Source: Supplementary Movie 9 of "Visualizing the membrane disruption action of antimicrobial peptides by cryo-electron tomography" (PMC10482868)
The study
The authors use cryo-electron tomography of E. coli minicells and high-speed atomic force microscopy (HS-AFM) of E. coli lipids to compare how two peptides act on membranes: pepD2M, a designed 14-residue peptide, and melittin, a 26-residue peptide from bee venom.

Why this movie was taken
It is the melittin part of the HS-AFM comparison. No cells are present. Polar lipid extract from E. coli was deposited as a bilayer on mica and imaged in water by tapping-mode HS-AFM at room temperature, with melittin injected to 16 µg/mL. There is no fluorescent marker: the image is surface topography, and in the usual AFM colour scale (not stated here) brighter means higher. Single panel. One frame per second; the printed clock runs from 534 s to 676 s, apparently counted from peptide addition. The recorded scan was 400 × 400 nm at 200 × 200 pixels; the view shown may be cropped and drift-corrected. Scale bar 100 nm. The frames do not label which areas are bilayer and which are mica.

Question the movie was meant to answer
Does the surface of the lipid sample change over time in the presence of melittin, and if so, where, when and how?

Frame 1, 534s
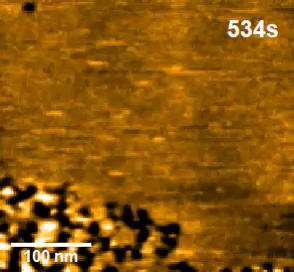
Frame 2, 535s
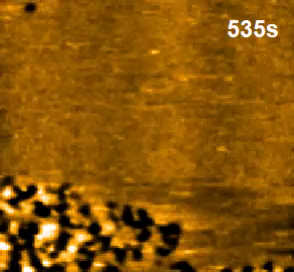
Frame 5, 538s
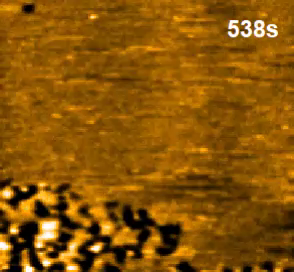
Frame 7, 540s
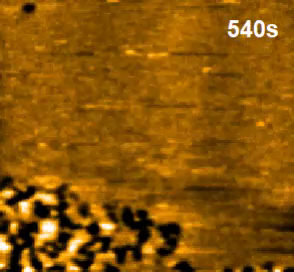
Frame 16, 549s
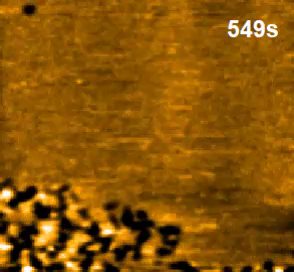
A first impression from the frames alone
Pits fill and raised patches flatten together inside a fixed outline, with melittin presumably still present. Seen in frames: branched gaps narrow and split (compare 534, 601, 637 and 655 s), and most tall patches subside over the same period. Highs and lows both move toward the level of the sheet. Established knowledge: line tension favours closing bilayer edges, whereas melittin at sufficient density is expected to open or dissolve lipid. Inference: material may pass from the raised patches into the gaps, so part of the early damage may be a transient, out-of-equilibrium state that anneals. A tip sweeping loose aggregates into pits is a serious alternative. Tip blunting would narrow pits but should not lower mounds, and the lone pit does not shrink in step.

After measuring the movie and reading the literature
Lipid fills bare mica, not healing damage
The patchy corner of the image does become flatter over two minutes, but the paper's own earlier images show it was bare mica being covered by deposited lipid after melittin was added, not a melittin wound healing itself.

Two tests the first reader's mechanism needs cannot be run here: a volume balance in raw heights and an unscanned neighbouring area. There is also no peptide-free control. So cause and lipid source stay untested; what follows is what is seen, in one field.

The flattening is real. Between about 544 and 654 s, 8 of 8 gaps lost area and 16 of 17 raised patches became lower; 14 of 17 also shrank, but 3 grew, and 5 new raised spots and 2 new gaps appeared. Low area fell 36% and high area 41%, and the network split from 9 pieces to 22. Gaps closed from their rims. The change stalled after about 656 s.

Display or tip change is a poor explanation: the lone pit kept its area at three levels and new dimples deepened in the sheet meanwhile. Its depth proves nothing, because its floor is clipped black, and Fig. 6b shows that depth declining.

The premise of a 'damaged zone' fails. Fig. 6c shows this corner uniformly black beyond a sharp bilayer edge at 0 s, holding separate islands at 120 s, crowded islands at 180 s and narrower gaps at 600 s. The authors call it lipid deposition on free mica. The gaps are therefore remaining uncovered areas between deposits, not holes opened in the sheet. At the 5 sheet sites I followed, none closed during the clip, though one (#10) stayed near noise, and the paper reports that #10 later disappears.

Movie 6, with pepD2M, repeats filling of bare mica but not raised patches. Movie 5 shows holes refilling without joint loss of bright material. The joint fall of highs and lows thus repeats in 0 of 2 testable movies.

Transfer from mounds to gaps is possible. Visible loss is 76% of visible gain, but a tenth of the zone starts clipped, the least-mounded third filled too, and net zone height rises slightly against the whole sheet yet falls against the sheet beside it. My local-coupling test failed its positive control.

A caution for reusers: Fig. 6c's panel printed 675 s shows tall bright cover here, unlike movie 675 s, and the figure dates pit #8 to 553 s while the movie has it at 534 s.

Nearest paper besides the source is PMC10672887, where 2 of 3 followed CM15 voids in E. coli lipid close. The main event is already in the source; only the sinking of raised patches is unremarked.

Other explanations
1. Melittin-damaged bilayer that anneals (first reader). Against: no bilayer in this corner at 0 s. For: rim-first closing fits line tension, but spreading islands predict it too. About 3%.
2. Mound-to-gap transfer. Needs a volume balance in raw heights, which cannot be run. For: visible excess lost (517) is 76% of visible depth gained (682); gap pixels near mounds filled more, though these are also nearer rims. Against: black clipping hides depth; net sign flips with the reference; the right third, with fewest mounds, filled too (low fraction 0.50 to 0.37); tile coupling was about -0.3, but the positive control gave -0.21, so that test is uninformative.
3. New lipid from solution. For: earlier deposition in Fig. 6c. Against: zone height beside the local sheet did not rise. Not separable from 2.
4. Tip sweeping or compressing loose deposits. Needs an unscanned neighbour, which does not exist. For: streaks, appearing and vanishing bright spots. Weakly against: gap-edge profiles alike in four directions. Contributory 30%, sole cause 10%.
5. Tip blunting, feedback or display change. Against: lone pit area constant at three levels, new dimples deepen in the sheet, and 3 of 17 mounds grew. For: a blur-plus-gain model still explains 62-66% of late zone variance, and the lone pit's floor is clipped. About 7%.

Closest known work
PMC10482868 (source, opened) is nearest: same field, reported as lipid deposition on free mica. Left over: raised patches sink in the same period.
PMC10672887 (opened): CM15, a cecropin-melittin hybrid, on E. coli polar lipid on mica; 2 of 3 followed voids close within 46 min, third shrinks. Same: lipid, support, gaps closing with peptide present. Differs: voids made by peptide in a bilayer.
PMC8465339 (passages opened): indolicidin defects smooth out at higher dose; lipids shift into spaces under peptide. Differs: other peptides, PC bilayers.
PMC12735085 and PMC7725780: search openings only, not opened.

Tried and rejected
Lone pit depth as gain control: withdrawn, clipped; area used instead. Feedback overshoot: edge profiles alike in four directions. Row levelling as cause of mounds: row correlation 0.37, but the right-hand sheet is low (-0.11), not lifted. Volume balance: abandoned; clipping, and sign depends on reference. Local coupling: positive control failed. Pixel-class averages include regression to the mean, so object counts were added. One offset between figure and movie clocks: not established. Movie 6 mask was fixed, drift unchecked.

